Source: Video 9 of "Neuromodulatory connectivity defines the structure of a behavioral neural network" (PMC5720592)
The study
The authors target neurons that carry receptors for ecdysis hormones, silence or activate them, and record behaviour or calcium activity. Pupal ecdysis is a sequence of abdominal movements made inside the puparium, about 12 h after puparium formation. ETHRA is the A-isoform of the receptor for Ecdysis Triggering Hormone (ETH).

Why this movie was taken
It compares a silenced pupa with a control, filmed side by side. Left, labelled Non-CCAP/ETHRA-Gal4 >UAS-Kir2.1: the potassium channel Kir2.1 suppresses neurons that express ETHRA but not the peptide CCAP (CCAP-Gal80 blocks Gal4 in CCAP cells). Right, labelled UAS-Kir2.1 Control: unsuppressed animal. Pupae are seen from the ventral side through puparia made clearer with halocarbon oil and water, using a camcorder on a stereomicroscope; no fluorescent marker is used. Movements scored include lifting of the abdomen tip, rolling contractions of the lateral body wall, side-to-side swinging and stretch-compressions; printed Phase labels are the authors' scoring. Playback 30X; no clock or scale bar is visible in the frames seen.

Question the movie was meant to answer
Do the movements of the silenced pupa differ from the control in type or timing, and if so how?

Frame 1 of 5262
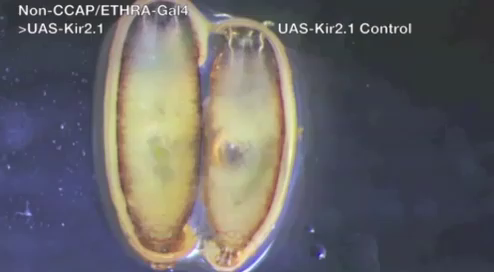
These are two *Drosophila* prepupae around the time of pupal ecdysis, when the animal sheds its larval-derived cuticle inside the puparium and abdominal muscle contractions help push out the head and extend the wings and legs. From other work, Inka cells on the tracheae release ETH, which acts on central neurons carrying its receptor. Some ETHRA neurons make CCAP and related peptides, while others do not. Together they are thought to drive motor circuits through an ordered programme, from lifting and rolling to swinging and then stretch-compression. In the left animal, Kir2.1 should hyperpolarise only the non-CCAP ETHRA neurons and make them hard to fire, leaving the CCAP cells free of Kir2.1. The comparison therefore asks which movements, or what timing, depend on those silenced cells.

Both animals appear to be before head eversion: neither shows a distinct everted head, and pale, probably tracheal, strands still run to the front end of the control. The control's round mid-body inclusion is probably the gas bubble that forms before ecdysis; the silenced animal shows no equally distinct one, which could reflect timing or viewing depth. No Phase label is printed yet, and a single frame cannot reveal contractions, so any behavioural difference remains to be seen.

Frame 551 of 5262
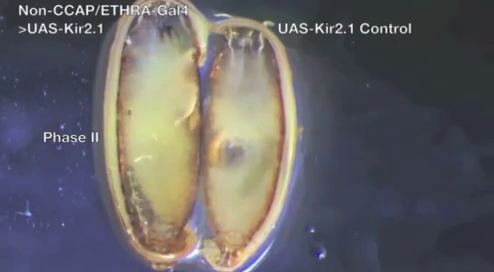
The silenced pupa has run a short Phase I, begun swinging and, early in that swinging, probably everted its head, so all three can happen with the non-CCAP ETHRA neurons suppressed. In Phase I its abdomen tip repeatedly draws forward and relaxes, about every 30 to 50 frames, and the space opening behind it probably holds gas expelled from the body, as in other work (PMC8331185). The authors' Phase I label lasts only about 260 frames. Phase II begins near frame 290: space switches from flank to flank roughly every 50 frames, and on the outer flank it spreads from the rear to mid-body. CCAP cells, free of Kir2.1, probably help drive this.

During the first swing, between frames 316 and 334, the dark larval mouth hooks come into view at the front and the opaque body contents surge forward behind them. The same sudden change marks head eversion in other controls of this study, although the extreme front here is partly hidden. Curved edges on the flanks soon afterwards are probably the rear margins of the wing pads.

The control shows no visible movement and keeps its mid-body bubble, so it is still pre-ecdysis. The silenced animal may simply have been older, and its short Phase I can be judged only against the control's own.

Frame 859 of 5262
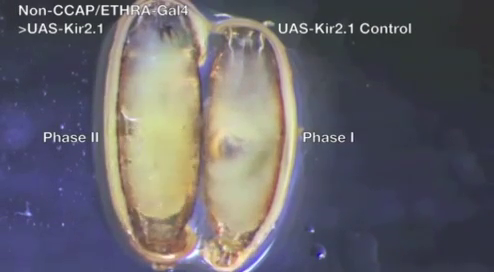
The control has now begun its own ecdysis programme, entering Phase I near frame 725 while the silenced pupa remains in Phase II. Its abdomen tip draws forward from the rear of the puparium, leaving a small cavity there, probably as ETH-responsive circuits contract abdominal muscle and displace gas backward. Its bubble persists but has shifted and lost its sharp outline. This fits lifting, though rolling of the body wall cannot be separated from it in this view. The control was therefore later rather than inactive, so different start times alone do not reveal a phenotype.

The silenced pupa's abdomen keeps swinging: space opens at the rear of one flank, reaches mid-body, then switches sides, with the cycle slowing from roughly 50 toward 80 frames. In other work swings also slow once the head is out (PMC8331185), which fits this animal's probable early head eversion. At the end the space lies evenly behind the tip, so its abdomen briefly returns to a lift-like, two-sided posture. Its mouth hooks stay ahead of the body, and no bright gas-like contours have gathered in front of its head.

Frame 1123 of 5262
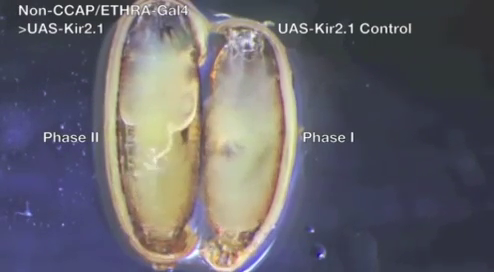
The control is still in Phase I and has redistributed the gas inside its puparium. Its abdomen tip lifts and relaxes about every 30 to 40 frames, a rhythm similar to the silenced pupa's Phase I, while the mid-body bubble shrinks to a faint remnant. Bright, crumpled contours then appear around the front strands and a dark space opens beside the front end. Gas has probably been driven backward and then forward by these contractions, as other work describes (PMC8331185), loosening the body from the puparium before the head everts. No everted head is visible in the control yet, and rolling cannot be isolated from lifting.

The silenced pupa keeps swinging in Phase II: its rear space switches flank repeatedly, then the abdomen narrows and reaches back to the rear, leaving gaps along both sides. Bright curved borders on the flanks, probably wing-pad edges, and an irregular line across the belly become sharper, probably where gas separates cuticle layers. Its head probably everted at the start of swinging, yet its front still shows none of the bright contours that the control has gathered there before everting. Gas may therefore have moved forward too late or too little in its short Phase I.

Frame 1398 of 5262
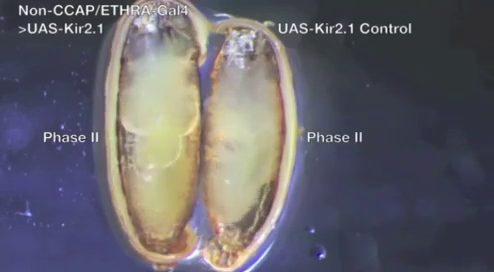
The control has switched from Phase I to Phase II, late in this interval. Its abdomen tip keeps lifting in place through most of the interval, then bends toward one puparial wall near frame 1370 and opens a dark space along the opposite rear flank, while the mid-body bubble remnant nearly disappears. Motor output has probably shifted to left-right alternating contraction, a change that other work links to CCAP neuron activity. The control's labelled Phase I lasted about 640 frames against about 260 in the silenced pupa. Because both starts are in view, silencing is associated here with a clearly earlier switch to swinging, although this is one pair.

The silenced pupa still swings: its flank gaps open and narrow repeatedly, and the probable wing-pad edges and belly line shift with them. From about frame 1250 bright, crumpled contours appear at its front end, so gas has probably reached there at last, and the front border and wing-pad edges slide backward. In the control the same contours came before any head eversion; here they come long after the silenced pupa probably everted its head.

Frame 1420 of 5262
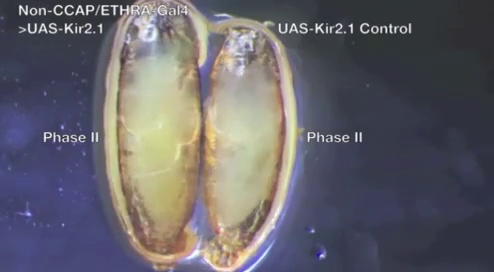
The control's abdomen is now truly swinging: its motor circuits reverse the bend within this short interval, strengthening the case for left-right alternation that a single bend could only suggest. The space along its rear flank, on the side away from the silenced pupa, nearly closes as the abdomen moves toward that wall, then reopens as the tip swings back. Muscles on the two sides probably contract in turn. A pale curved edge also appears at its mid-body, at about the level of the silenced pupa's probable wing-pad edges, so its appendages or loosened cuticle may be starting to separate from the body wall.

The silenced pupa makes a comparable movement: its outer mid-flank gap shrinks while a space opens along the outer rear flank, and the belly line slides backward and slants. Both animals can therefore generate swinging, so any defect here probably lies in timing, duration or effectiveness. The control's head is still inside its thorax, without the dark mouth hooks in view that accompanied the silenced pupa's probable eversion.

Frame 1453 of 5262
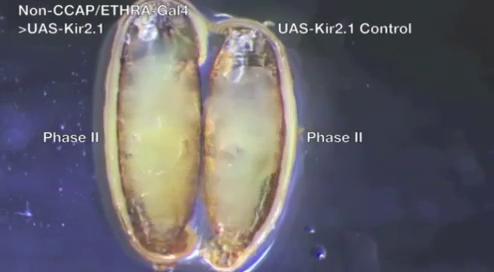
The control completes another swing, and its body is now also pulling away from the front of the puparium. The space along its outer rear flank nearly closes, then reopens and extends further forward than before, so the bend reaches more of the abdomen. Over the same swing, the clear chamber ahead of the body enlarges and gains a sharper rear border, while a bright strand within it slides backward, probably shed tracheal lining or loosened cuticle being drawn along. Alternating contractions are probably working the body backward out of its old cuticle. In other controls of this study a similar gas-lined chamber opens ahead of the body just before the head everts into it, but no everted head is visible here yet.

The silenced pupa moves less: its belly line and flank edges slip and fade, probably as cuticle layers press together again, while its front end hardly changes. The two animals are at different stages, because the silenced pupa probably everted its head long before, so its steadier front over one swing does not by itself show weaker movement.

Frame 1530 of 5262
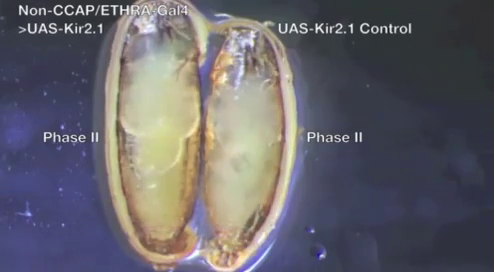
The control has probably everted its head. Its front first draws back and opens the chamber ahead of it; then, between about frames 1486 and 1504, the dark paired mouth hooks come into view in that chamber, the opaque body contents surge forward, and a pale translucent zone lies just behind the hooks. The mouth hooks stay there after the swing reverses. Swings probably force blood forward until the head pushes out and carries the larval mouthparts ahead of it; other work describes this pressure mechanism (PMC8331185). The eversion comes about 115 frames after swinging was first scored. Over the same swings the outer-flank gap opens at mid-body and then returns to the rear corner, and the wing-pad edges slide backward by about 6% of the puparium's length, so appendages and head are being pushed out together.

The silenced pupa also continues swinging: its outer rear gap closes, a long gap opens on the flank facing the control, and finally gaps lie along both flanks as its abdomen narrows. The wing-pad edges and belly line return, so their earlier fading was temporary. Its own head probably everted about 35 frames after swinging began, but its wing pads moved back only gradually, over about a thousand frames.

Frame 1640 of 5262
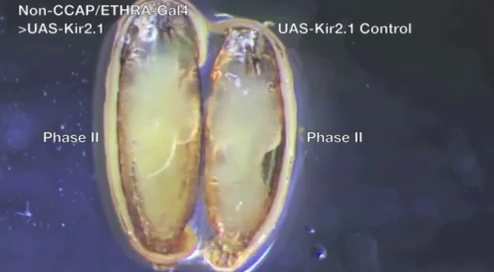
The control's swings now look like waves of contraction passing forward along the flank, not simple bends. Twice in this interval, the space on its outer side starts at the rear corner, then appears at mid-body just behind the probable wing-pad edge. Segmental muscles on that side are probably contracting in sequence from tail toward head, as other work describes for Phase II (PMC8331185). Near frame 1600 a pale, translucent dome becomes clear behind the mouth hooks, probably the everted head now standing ahead of the opaque thorax. The long strand in the front chamber has become a shorter, hooked piece, so the old lining is probably being detached or bunched up beside it.

The silenced pupa still swings: its outer wing-pad edge fades, then the edge and gap facing the control reappear, first toward the rear and later at mid-body. A forward wave therefore persists without the non-CCAP ETHRA neurons, here less sharply than in the control.

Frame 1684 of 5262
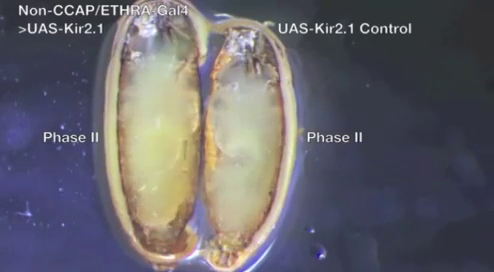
The control has passed its contraction to the opposite side of the abdomen, and this side too shows a forward wave. The outer mid-body space closes while the space on the flank facing the silenced pupa, first toward the rear, reappears at mid-body behind a sharpened, probable wing-pad edge and remains there. Folds across the belly fit muscles shortening on that side. A thin outer-rear space opened briefly and vanished without travelling forward, so not every rear space starts a wave; some probably reflect gas shifting as the body swings back. The smoothly rounded, translucent front behind the mouth hooks is probably the everted head, so swinging continues after the head is out.

The silenced pupa also alternates: its outer rear space widens, then space spreads behind the tip and opens on the inner rear flank as the abdomen draws forward. Its belly line fades, and no space reaches mid-body. Left-right switching therefore persists without the non-CCAP ETHRA neurons; this interval may catch only the start of its next wave.

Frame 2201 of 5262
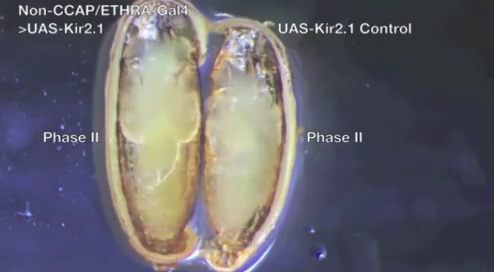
The control's contraction waves now reach the front of the body, not just mid-body. On the flank facing the silenced pupa, the space moves from mid-body to beside the front end, and a space later reappears further back. On the outer flank, spaces appear in turn at the rear, behind the wing-pad edge and beside the front, while another opens at the rear; space at mid-body follows space at the rear by about 36 frames. Segmental circuits are probably launching one wave as the last ends, pushing gas forward around the thorax and the newly everted head.

The silenced pupa also keeps cycling, about every 70 frames, close to the control. Its outer gap opens at the rear, moves up to mid-body and closes while space opens at the inner rear, several times over; between swings it holds a narrowed abdomen with gaps along both flanks. Its gaps stop behind the wing pads, and none is seen beside the thorax and head. Rhythm and rear-to-middle spread therefore survive without the non-CCAP ETHRA neurons; what is missing is the last, forward part, through weaker contraction or because less gas surrounds its thorax.

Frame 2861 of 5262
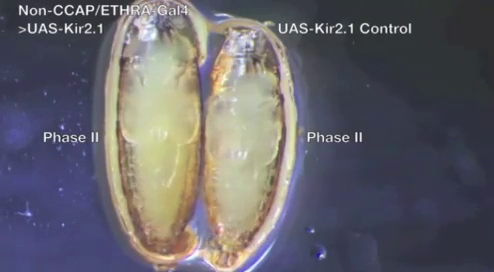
The control keeps making strong contraction waves, and these are probably now peeling the old cuticle off its wing and leg pads. Curved wing-pad edges sharpen on both flanks together with crumpled folds across the belly, which could be leg tips or loosened cuticle; the folds fade and return with successive swings. Spaces continue to open at the rear, behind the wing pads and beside the front end on both flanks. The everted head stays behind the mouth hooks and turns more opaque from its base, probably as blood and fat cells are pressed into it.

The silenced pupa also keeps swinging, roughly every 80 frames against 60 to 65 in the control. Its outer gap still starts at the rear and reaches mid-body about 36 frames later, much like the control's, and its wing-pad edges fade and return with the cycle. Its gap changes at mid-body are about a third smaller than the control's. Silencing therefore spares the rhythm and its forward direction, and appears to lower its strength, although gap contrast also depends on how much gas surrounds each body.

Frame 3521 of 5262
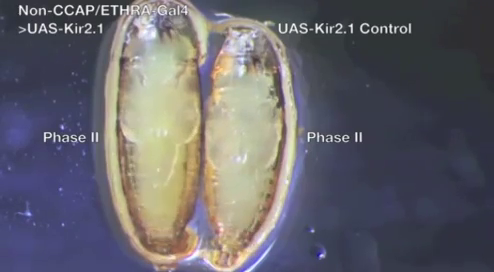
The control is still in Phase II, and its contractions repeatedly tense the belly surface over its new appendages. Folds below the wing pads taper toward the midline, appearing with sharpened wing-pad edges, fading and returning about once per swing. Their shape and recurrence suggest that the tips of extending legs lie beneath. Spaces still appear along the outer flank, at the rear and beside the front, so waves continue, but the cycle has slowed to about 90 frames. The head, translucent when it first everted, is now nearly as opaque as the thorax, so it has probably filled with blood and tissue.

The silenced pupa keeps a narrow abdomen with flank gaps that still open and close about every 70 frames, while glints come and go near the end of its belly line. That line may be the leg-bundle edge or a cuticle fold. Its swings have not slowed as the control's have, so the two programmes now differ more in tempo. Neither animal shows stretch-compression here.

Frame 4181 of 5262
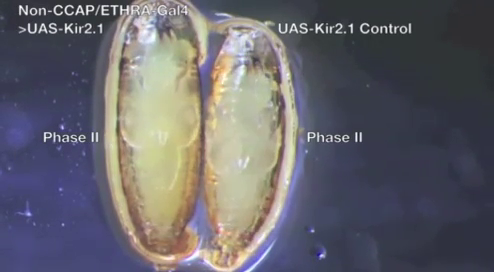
Both motor programmes remain in Phase II, and the silenced pupa is still alternating sides rather than just holding a narrow posture. Its belly line sharpens with glints at its end as space widens at the outer rear, then fades while a dark space appears at the inner rear; weaker versions of this exchange recur. Muscles on the two sides therefore probably still contract in turn without the non-CCAP ETHRA neurons, about every 70 frames, though forward travel can no longer be made out.

The control swings more slowly, about every 95 frames. Space along its outer flank reaches mid-body, where a line briefly extends backward from the wing-pad edge, bordering that dark space; space later opens at the outer rear and beside the head. Because this line resembles the silenced pupa's belly line, the latter is more likely the edge of a thin gas layer beneath the puparium than a leg-bundle edge. Gas may linger there because weak contractions clear it poorly. Neither animal has reached stretch-compression.

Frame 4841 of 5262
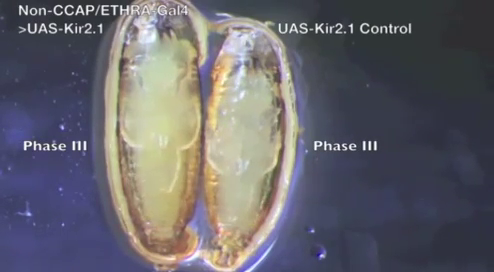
Both animals have now been scored as entering Phase III, the silenced pupa near frame 4545 and the control near 4795, so the switch out of swinging does not require the non-CCAP ETHRA neurons. Before its switch the control already shows both wing-pad edges sharpened together, with a lasting space behind the outer one, which fits the two sides shortening more evenly. The silenced pupa's belly line fades and returns while its midline glints lengthen backward and shorten again, so its muscles are still working weakly.

By the labels Phase II lasted about 4,250 frames in the silenced pupa and 3,400 in the control, a quarter longer. That difference is weak evidence, because this control's Phase II is itself unusual: more than five times its Phase I, against about 1.2 times in two other controls of this study. The shorter Phase I of the silenced pupa is the stronger timing difference. Its wing pads have moved back nearly as far as the control's since they first appeared, but they did so slowly, so its swings probably extended the appendages less efficiently rather than failing to extend them.

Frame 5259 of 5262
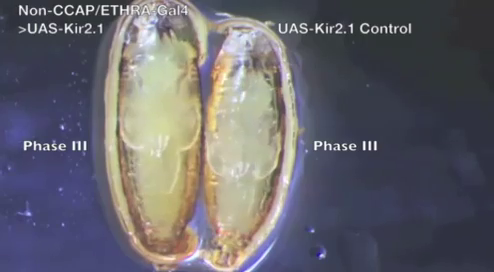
Both pupae are scored in stretch-compression, and the control's movement fits that better. Its two wing-pad edges and the glints between them repeatedly sharpen or spread toward the midline and then fade together, while no space travels forward along a flank. The abdomen is probably shortening and relaxing more evenly, pressing blood into the wing and leg pads. In other work this phase begins with alternating contractions that only later become symmetric (PMC8331185), and some unevenness between the flanks remains here.

The silenced pupa's midline glints lengthen and shorten, sometimes with extra glints at the end of its belly line, while its wing-pad edges hardly change. Its two flanks do not visibly act together, so entry into this phase rests on the authors' label, and its movements look weaker. The non-CCAP ETHRA neurons are therefore not strictly needed to leave swinging, but whether stretch-compression is normal without them stays open.

Overall, in this one pair, silencing left the order of phases intact and head eversion probably possible, shortened Phase I, delayed the arrival of gas at the front and slowed the backward movement of the wing pads.

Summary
Inka-cell ETH is known to act on central neurons that order abdominal motor programmes; contractions then move gas and blood to loosen the old cuticle, evert the head and extend the appendages. Here Kir2.1 should quiet only the non-CCAP ETHRA neurons. At frame 1 neither pupa was visibly moving. The silenced pupa lifted its abdomen rhythmically in Phase I for about 260 frames, began swinging near 290 and probably everted its head within the first swing (316–334), when its mouth hooks came into view and its contents surged forward. The control lifted with a similar rhythm but for about 640 frames (725–1365), losing its bubble as gas probably moved to the front by 1123. It swung from about 1375, drew back from the front, and probably everted its head at about 1486–1504. Both pupae then swung for thousands of frames, with space moving forward from the rear along the flank; only in the control did it reach the thorax and head. Gas-like contours reached the silenced pupa's front only after 1250. Both were labelled Phase III by 4841, the silenced one first; by 5259 the control's sides acted more evenly, the silenced pupa's movements more weakly.

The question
The movie answers mainly for timing. All three labelled phases occur in order in the silenced pupa, and head eversion probably does too. Its Phase I is about 0.4 times as long as the control's, with a similar lifting rhythm, so the switch to swinging comes early. Its Phase II label lasts about a quarter longer, but this control's Phase II is itself unusually long beside other controls of the study, so that difference is weak. Swing type is preserved: alternation continues about every 50 to 80 frames, and space spreads from rear to mid-body (300–1380, 2200–2860) with lags like the control's, but gap changes are smaller and do not reach the front. The control's swings slow to 90 frames or more after 2860; the silenced pupa's do not. Whether rolling is normal, and whether its Phase III is truly symmetric, could not be resolved. This is one pair, and phase boundaries are the authors' labels.

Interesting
1. Gas and head come in reversed order. In the control, and in other controls of the study, bright gas-like contours gather at the front before the head everts; in the silenced pupa they arrive about 900 frames afterwards (325, then 1250). Shortened Phase I may leave gas misplaced without blocking eversion. Fairly sure of the order, less sure the contours are gas. Test: track gas by X-ray imaging, and withdraw the bubble from controls.

2. Phase I is cut short although its lifting rhythm looks ordinary (1–290 against 725–1365). The silenced neurons may hold back the switch to swinging rather than generate lifting. Kinin neurons are one candidate group, since they respond to ETH and set the timing of this step (PMC4581697). Moderately sure of the shortening, tentative on the cells. Test: silence kinin neurons alone, and image CCAP-cell calcium for an earlier onset.

3. The silenced pupa's wing-pad edges took about a thousand frames to move back by 7% of the puparium's length, whereas the control's moved 6% within about 100 frames of starting to swing (350–1390, 1420–1530). Similar swing rhythm with slower displacement suggests less force per swing, or more friction where gas is lacking. Tentative. Test: image muscle calcium and shortening segment by segment during the first swings.

